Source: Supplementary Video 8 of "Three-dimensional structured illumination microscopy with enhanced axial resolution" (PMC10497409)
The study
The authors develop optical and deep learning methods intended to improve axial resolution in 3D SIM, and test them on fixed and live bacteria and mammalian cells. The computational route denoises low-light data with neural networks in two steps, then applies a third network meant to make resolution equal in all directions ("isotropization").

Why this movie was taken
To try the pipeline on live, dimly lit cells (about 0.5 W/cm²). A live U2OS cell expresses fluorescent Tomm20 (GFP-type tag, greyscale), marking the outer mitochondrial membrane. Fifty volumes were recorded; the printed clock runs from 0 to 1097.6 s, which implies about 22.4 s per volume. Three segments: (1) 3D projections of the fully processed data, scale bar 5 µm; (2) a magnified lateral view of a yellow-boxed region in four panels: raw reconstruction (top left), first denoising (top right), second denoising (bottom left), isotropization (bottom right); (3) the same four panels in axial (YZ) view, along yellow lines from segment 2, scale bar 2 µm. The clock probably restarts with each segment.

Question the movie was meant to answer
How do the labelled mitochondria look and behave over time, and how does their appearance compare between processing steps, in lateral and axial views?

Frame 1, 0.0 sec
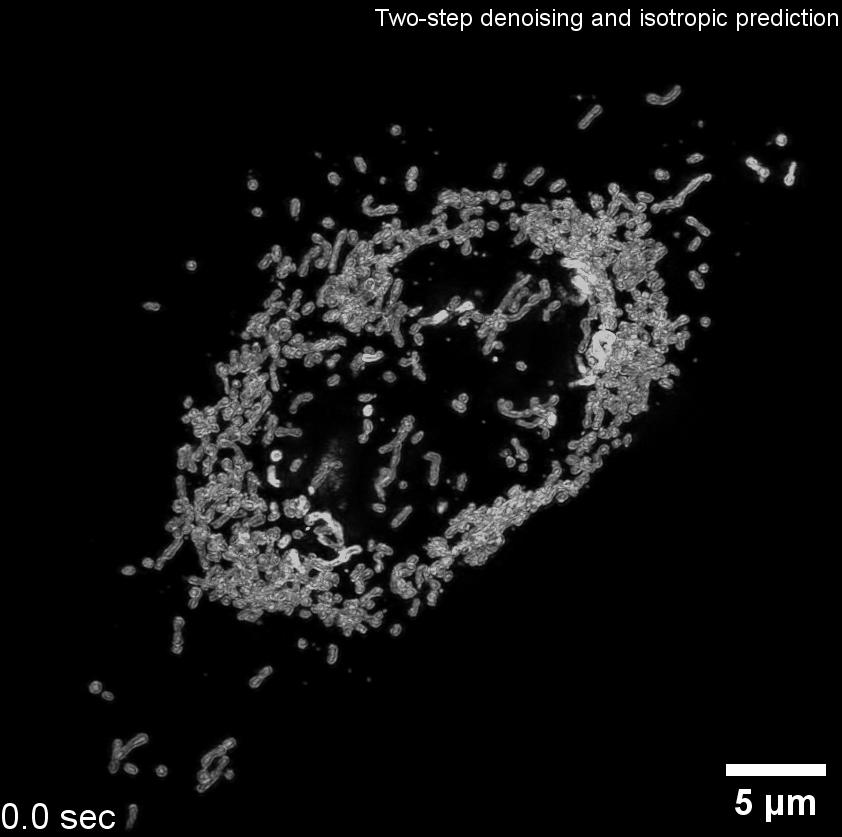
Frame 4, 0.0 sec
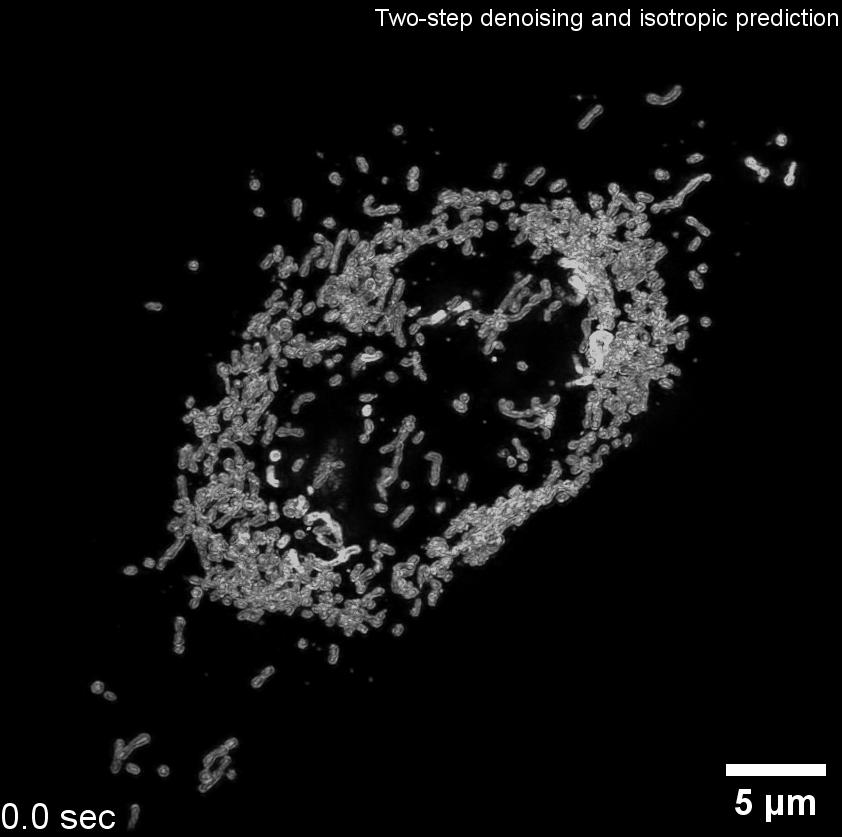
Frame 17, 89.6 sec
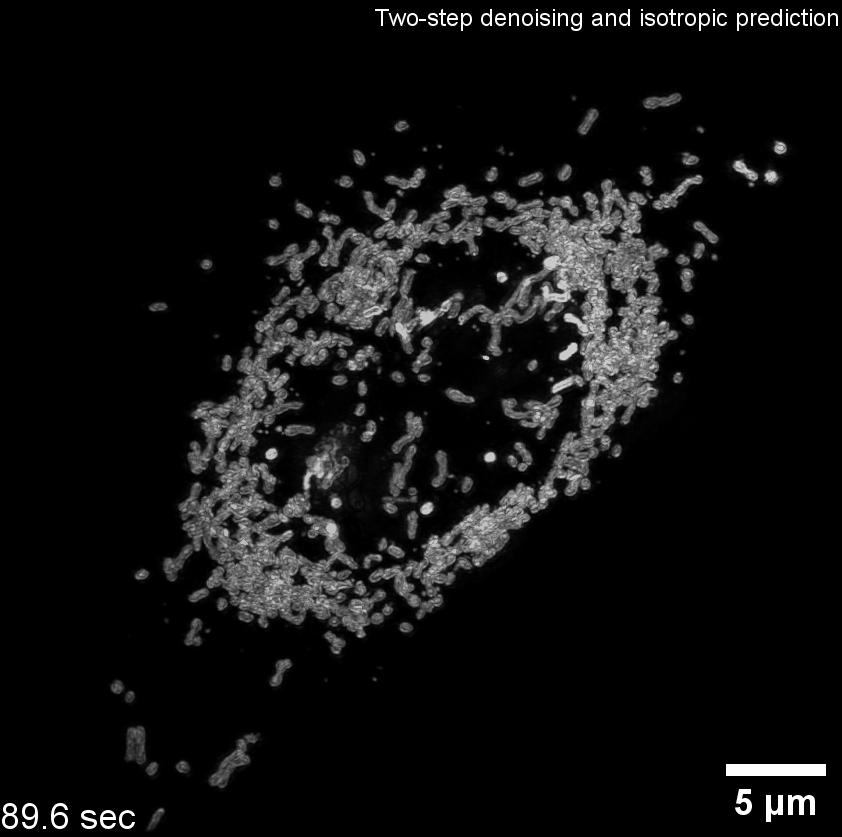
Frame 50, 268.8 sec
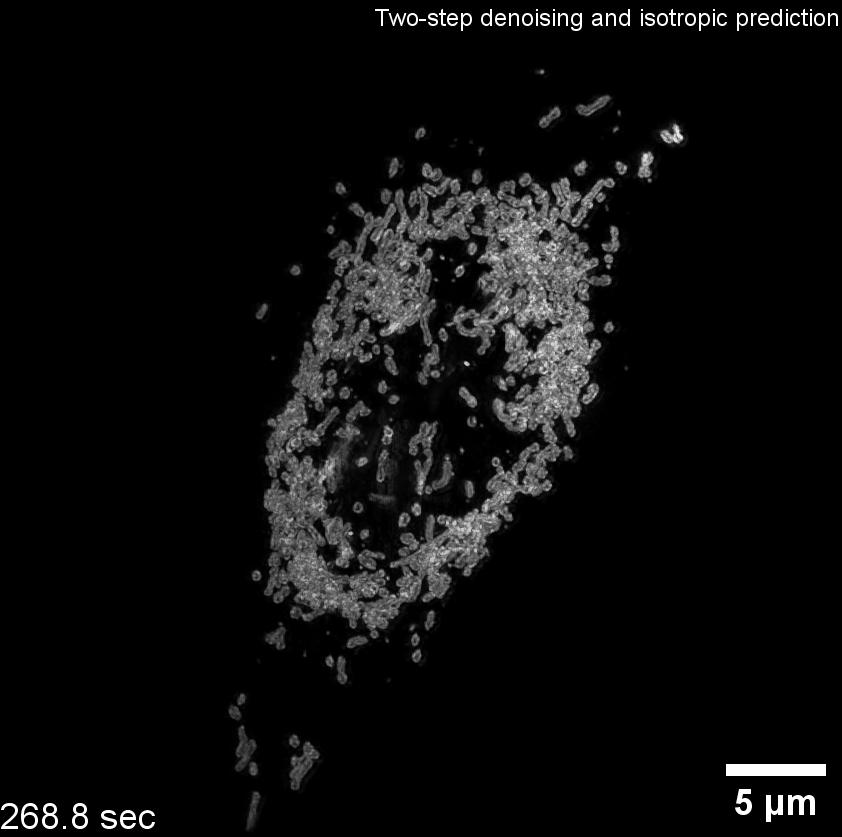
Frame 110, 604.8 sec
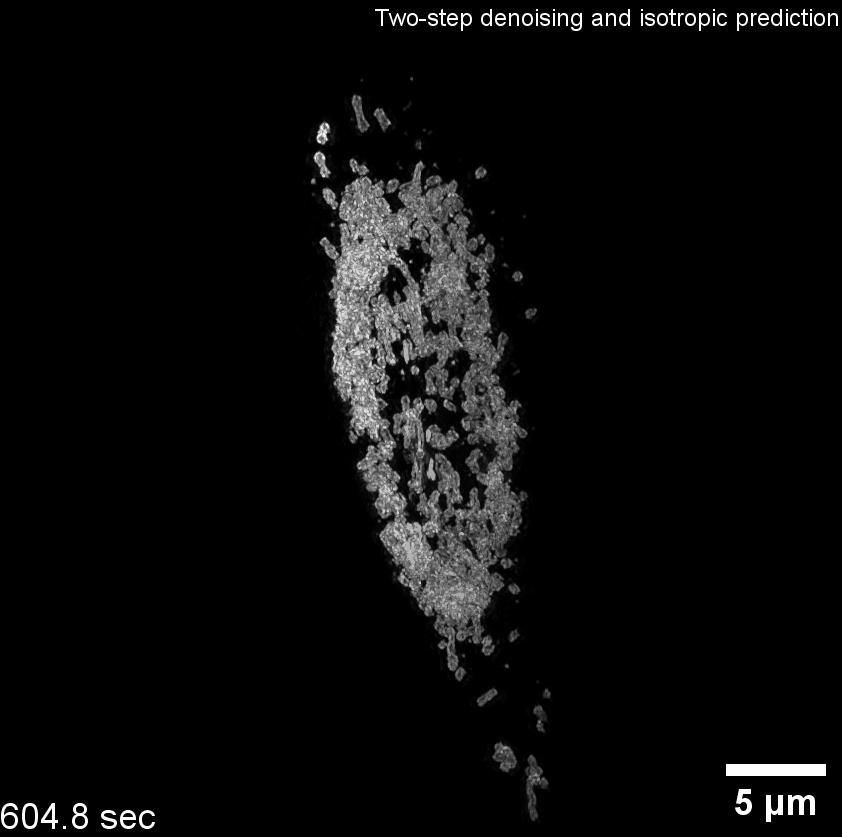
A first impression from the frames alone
One small, solid, bright Tomm20 punctum seems to stay put for 18 minutes while mitochondria move around it. Seen: a compact dot with no hollow centre, much smaller than the hollow mitochondria, recurs in most sampled volumes from 0.0 to 1097.6 s. Its position along the turning axis varies by only about half a micrometre, and at the end it lies near the mirrored place expected after the turn. The notes do not discuss it. Inference: this is one nearly immobile object. It could be a mitochondrial remnant, a tethered vesicle, tagged protein in a lysosome, misrouted tag on another organelle, or debris on the glass. Its stillness argues against an ordinary free mitochondrion.

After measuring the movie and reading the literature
A steady bright dot away from mitochondria
In one living cell, a tiny, bright, solid dot carrying a mitochondrial surface label stays within less than a micrometre of one place for 18 minutes, about one micrometre from the nearest mitochondria and off the glass, but nothing in the movie shows what it is or whether it lies in the nucleus.

First, what is missing: the raw panels do not cover this dot, no second label marks the nucleus or lysosomes, and brightness cannot be followed because the display is clipped and the volumes were histogram-matched. This is one dot in one cell.

Within those limits the observation holds. A kymograph shows one bright line through the turn, and a single rotating point fits the track to about 0.1 um. The dot is followed in 42 of 50 volumes. The other eight are near edge-on, where the mitochondrial rim hides it; Fig. 5b, a face-on view of volume 25, has an unmarked dot at the place predicted by hand. It is solid, about 0.2 um wide, and the brightest isolated solid spot in 8 of 8 frames ranked. It stays compact at every tilt, which a fixed-pixel column would not.

It is steady, not motionless. It wanders 0.67 um in y and its displacement keeps growing, relative to a cell that the authors registered. A hollow mitochondrion beside it is at least as steady over the last 18 volumes. Stillness therefore does not argue against a mitochondrion, and that part of the first reading fails.

What separates it from mitochondria is distance. Parallax within each volume puts its nearest mitochondrial blob about 1.3 um away in 3D, and all 148 of 148 blobs within 2.25 um, over 18 volumes, lie nearer the flat face. The long fit disagrees by 9 px in depth, but even then the median distance is 0.92 um. It is therefore not debris on the glass, and not attached to the tubule tip that seems to touch it in projection.

Whether it is in the nucleus is open. The region is ringed and underlain by mitochondria, as a nucleus would be. But nothing lies directly above the dot (0 of 148), other blobs and dimmer dots occur at similar depth, and the stack is only about 4 um deep, so the cell top may be cut off. I put being within the nuclear height at 60%.

The likeliest identity is a by-product of transient mEmerald-Tomm20 overexpression: tag aggregate, endolysosome or peroxisome; autofluorescence or a mitochondrial vesicle are alternatives. Late endosomes in nuclear invaginations, mitochondria in some nuclei and matrix-free vesicles are all known. What is new is only this dot's track. A nuclear-envelope and lysosome co-label with the raw stack would settle it.

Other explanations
1. Different dots taking turns: 3%. For: 8 volumes not tracked. Against: kymograph, one rigid fit, constant brightness rank, Fig. 5b in the gap.
2. Debris on the glass or outside the cell: 3%. Against: about 1.7-2 um above the flat face and inside the cell outline.
3. Fixed pixel, SIM pattern or network invention: 5%. Against: compact at every tilt, wanders. For: raw data unseen; its depth is close to the middle of the stack; registration can move a camera-fixed spot.
4. Vesicle or tiny remnant shed by a mitochondrion: 20%. For: a tubule tip comes within 0.3-0.5 um laterally. Against: that tip is about 0.5-1 um or more deeper; the dot exists from frame 1, so no birth is seen.
5. Body lying on the upper nuclear surface, not within the nuclear height: 35%. For: 0 of 148 near neighbours above it. Against: blobs at Z -20 or beyond occur within 3-4 um.
6. Stillness as evidence against a mitochondrion: not supported; a neighbour mitochondrion is as steady.
Lysosome, peroxisome, lipofuscin and aggregate cannot be told apart here.

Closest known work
PMC5362417 (opened by keyword), nearest: Rab7 late endosomes within nuclear-envelope invaginations, also in live cells. Same: small bodies associated with the nucleus. Differs: no Tomm20; mitochondria with a matrix GFP were excluded. 
PMC7140638 (opened by keyword): mitochondria inside about 1% of rat cardiomyocyte nuclei and in invaginations, by electron microscopy; it also cites mitochondria in nuclei of cultured cells. Differs: whole mitochondria, fixed tissue. 
PMC10998583 (opened by keyword): matrix-excluded vesicles made by tail-autotomy fission; this fission occurs in U2OS. Differs: no nuclear depth or long stillness in the passages read. 
PMC9243388 (opened by keyword): review; only cites HeLa nuclear tubules with mitochondria (title seen). 
PMC7993989 (abstract only): non-imported mitochondrial proteins sent to the yeast nucleus. 
Left as new: only this single unidentified Tomm20-GFP dot and its 18-minute 3D position. Ten searches found no report of the same thing; that is a weak negative.

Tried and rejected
Dots taking turns (kymograph, Fig. 5b). Glass debris (depth). Fixed-pixel column (width against tilt). Stillness as evidence against a mitochondrion (neighbour control). Brightness over time: abandoned, clipped and histogram-matched. Coarse neighbour tracking merged objects and was discarded; the later neighbour track failed in volumes 1-3. My earlier statement that the dot is alone in an empty void at mid-nucleus was narrowed: other blobs share its depth and nothing lies directly above it. Raw-data check not possible.

